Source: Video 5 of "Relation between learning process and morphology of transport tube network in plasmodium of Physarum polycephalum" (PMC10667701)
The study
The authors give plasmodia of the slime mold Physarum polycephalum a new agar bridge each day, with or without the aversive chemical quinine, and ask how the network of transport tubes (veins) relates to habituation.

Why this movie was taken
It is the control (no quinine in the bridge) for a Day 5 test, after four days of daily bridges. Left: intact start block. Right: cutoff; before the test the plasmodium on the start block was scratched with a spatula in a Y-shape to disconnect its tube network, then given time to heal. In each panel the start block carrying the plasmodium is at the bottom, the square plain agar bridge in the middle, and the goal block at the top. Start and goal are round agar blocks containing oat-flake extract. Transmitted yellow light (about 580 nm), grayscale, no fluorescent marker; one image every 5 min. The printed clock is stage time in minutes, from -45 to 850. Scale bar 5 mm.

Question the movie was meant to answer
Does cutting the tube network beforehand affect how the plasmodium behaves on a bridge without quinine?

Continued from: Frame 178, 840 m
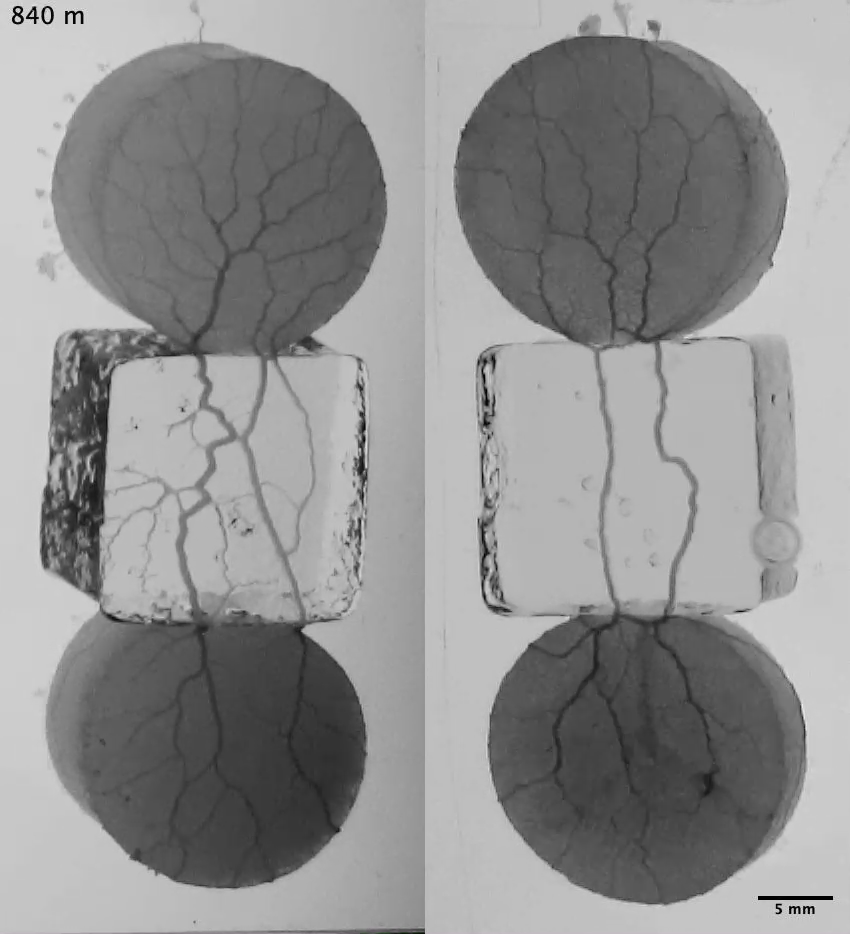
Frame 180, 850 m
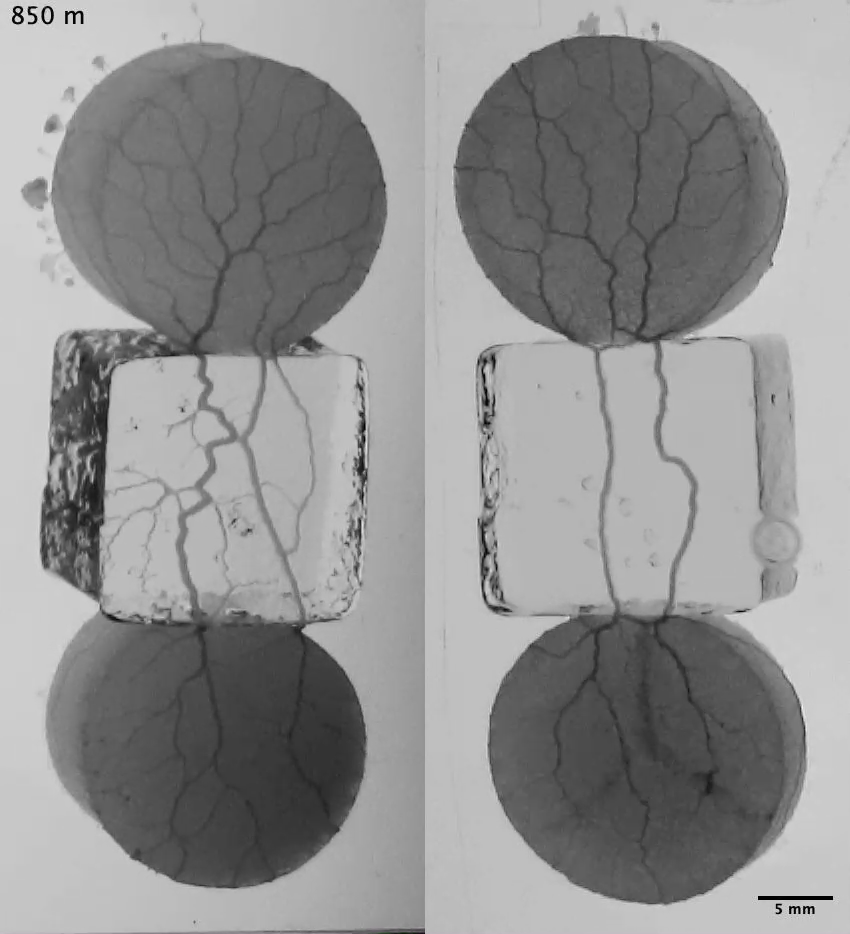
Both plasmodia are still redistributing cytoplasm as the movie ends. The intact one renews exploration: several small remnants beside its goal block refill, the largest becoming a dense lobe that advances about 1 mm in 10 minutes, while an older pale fan nearby breaks up. My earlier picture of failing fronts was therefore too final there. Its bridge trunks barely change, so existing channels suffice.

The cut plasmodium thickens its goal veins, especially the outer longitudinal ones, as several start-block veins thin and its goal-tip fronts shrink. These opposite changes suggest cytoplasm shifted toward the goal through steady bridge trunks, although local drainage could contribute. The wound bands stand out again, but the vein past the lower-left arm is again well filled and continuous into the far sector, so that reconnection lasts to the end.

In this single pair, cutting did not slow crossing of plain agar: after similar entry times the cut plasmodium averaged about 0.23 mm/min against 0.17 and arrived about 25 minutes earlier, possibly by individual variation.

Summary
Each Physarum plasmodium is one giant cell. Known actomyosin contractions, too fast for this sampling, pump endoplasm through veins, and veins carrying more flow tend to thicken. By 0 min the cut cell's wound had filled with protoplasm. Both cells entered the plain agar by 10 min as lobes that merged into sheets, the cut cell advancing at about 0.23 mm/min and the intact one at 0.17. The cut cell reached the oat-extract block at about 85 min, the intact one near 110 min. Each piled up cytoplasm there, spread as a thick fan and pruned its bridge sheet toward a few trunks, the cut cell earlier and further. The blocks were filled by about 325 min (cut) and 380 min (intact). Both then became vein-linked territories at the two ends of the bridge. From about 435 min fronts left the blocks or re-entered bare agar, and many later failed, probably as food declined. Veins crossed one arm of the wound from about 520 min, perhaps earlier, and one remained at 850 min, when both cells kept stout bridge trunks.

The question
For this pair, cutting did not slow crossing of plain agar. Frames at 10 min show entry, 45 min shows the cut cell ahead, and 90 and 110 min bracket the two arrivals. Timing from tip entry to arrival is also how other habituation work scores crossing (PMC13481565). The delay before entry cannot be compared: the intact cell met its bridge by -45 min, the cut one at about -5 min, and the panels may have been aligned in editing. The movie answers partly: one pair cannot show that cutting has no effect or speeds crossing. Unscratched control plasmodia in the study's Movie S1 reached their goals at about 95 to 130 min on its clock, so the gap of about 25 minutes here is comparable to ordinary variation. The networks did differ: at 145 and 380 min the cut cell had fewer bridge routes. During crossing, veins reached both sides of the wound junction but dense material hid any link, so flow across it is possible. Without quinine, this says nothing about habituation by itself.

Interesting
1. The cut cell's right trunk nearly vanishes by 380 min but is stout again along the same route by 540 min. Thin veins may preserve a route for later use. The recovery is clear; the route memory is a guess. Test: sever the faint vein with a laser and see whether the trunk returns there.

2. Trunks turn wavy repeatedly: at about 260 min and 470–495 min in the intact cell and 490 min in the cut one, straightening within the next hour or so, and bending again late. Early bends come as tubes refill, so filled tubes may lengthen and buckle between anchored points. But the intact cell's strongest zigzag starts near 740 min without widening, so growth or compression may matter too. Low to moderate confidence. Test: track tube length, diameter and adhesion points while changing internal pressure.

3. From about 135 min the cut cell feeds its two bridge trunks from opposite sides of a wound arm, and they persist to 850 min even after veins cross another arm. The wound may template the network, letting sectors rejoin on the bridge. Low confidence, since the intact cell also has two main trunks. Test: vary cut orientation in many cells and follow injected tracer.

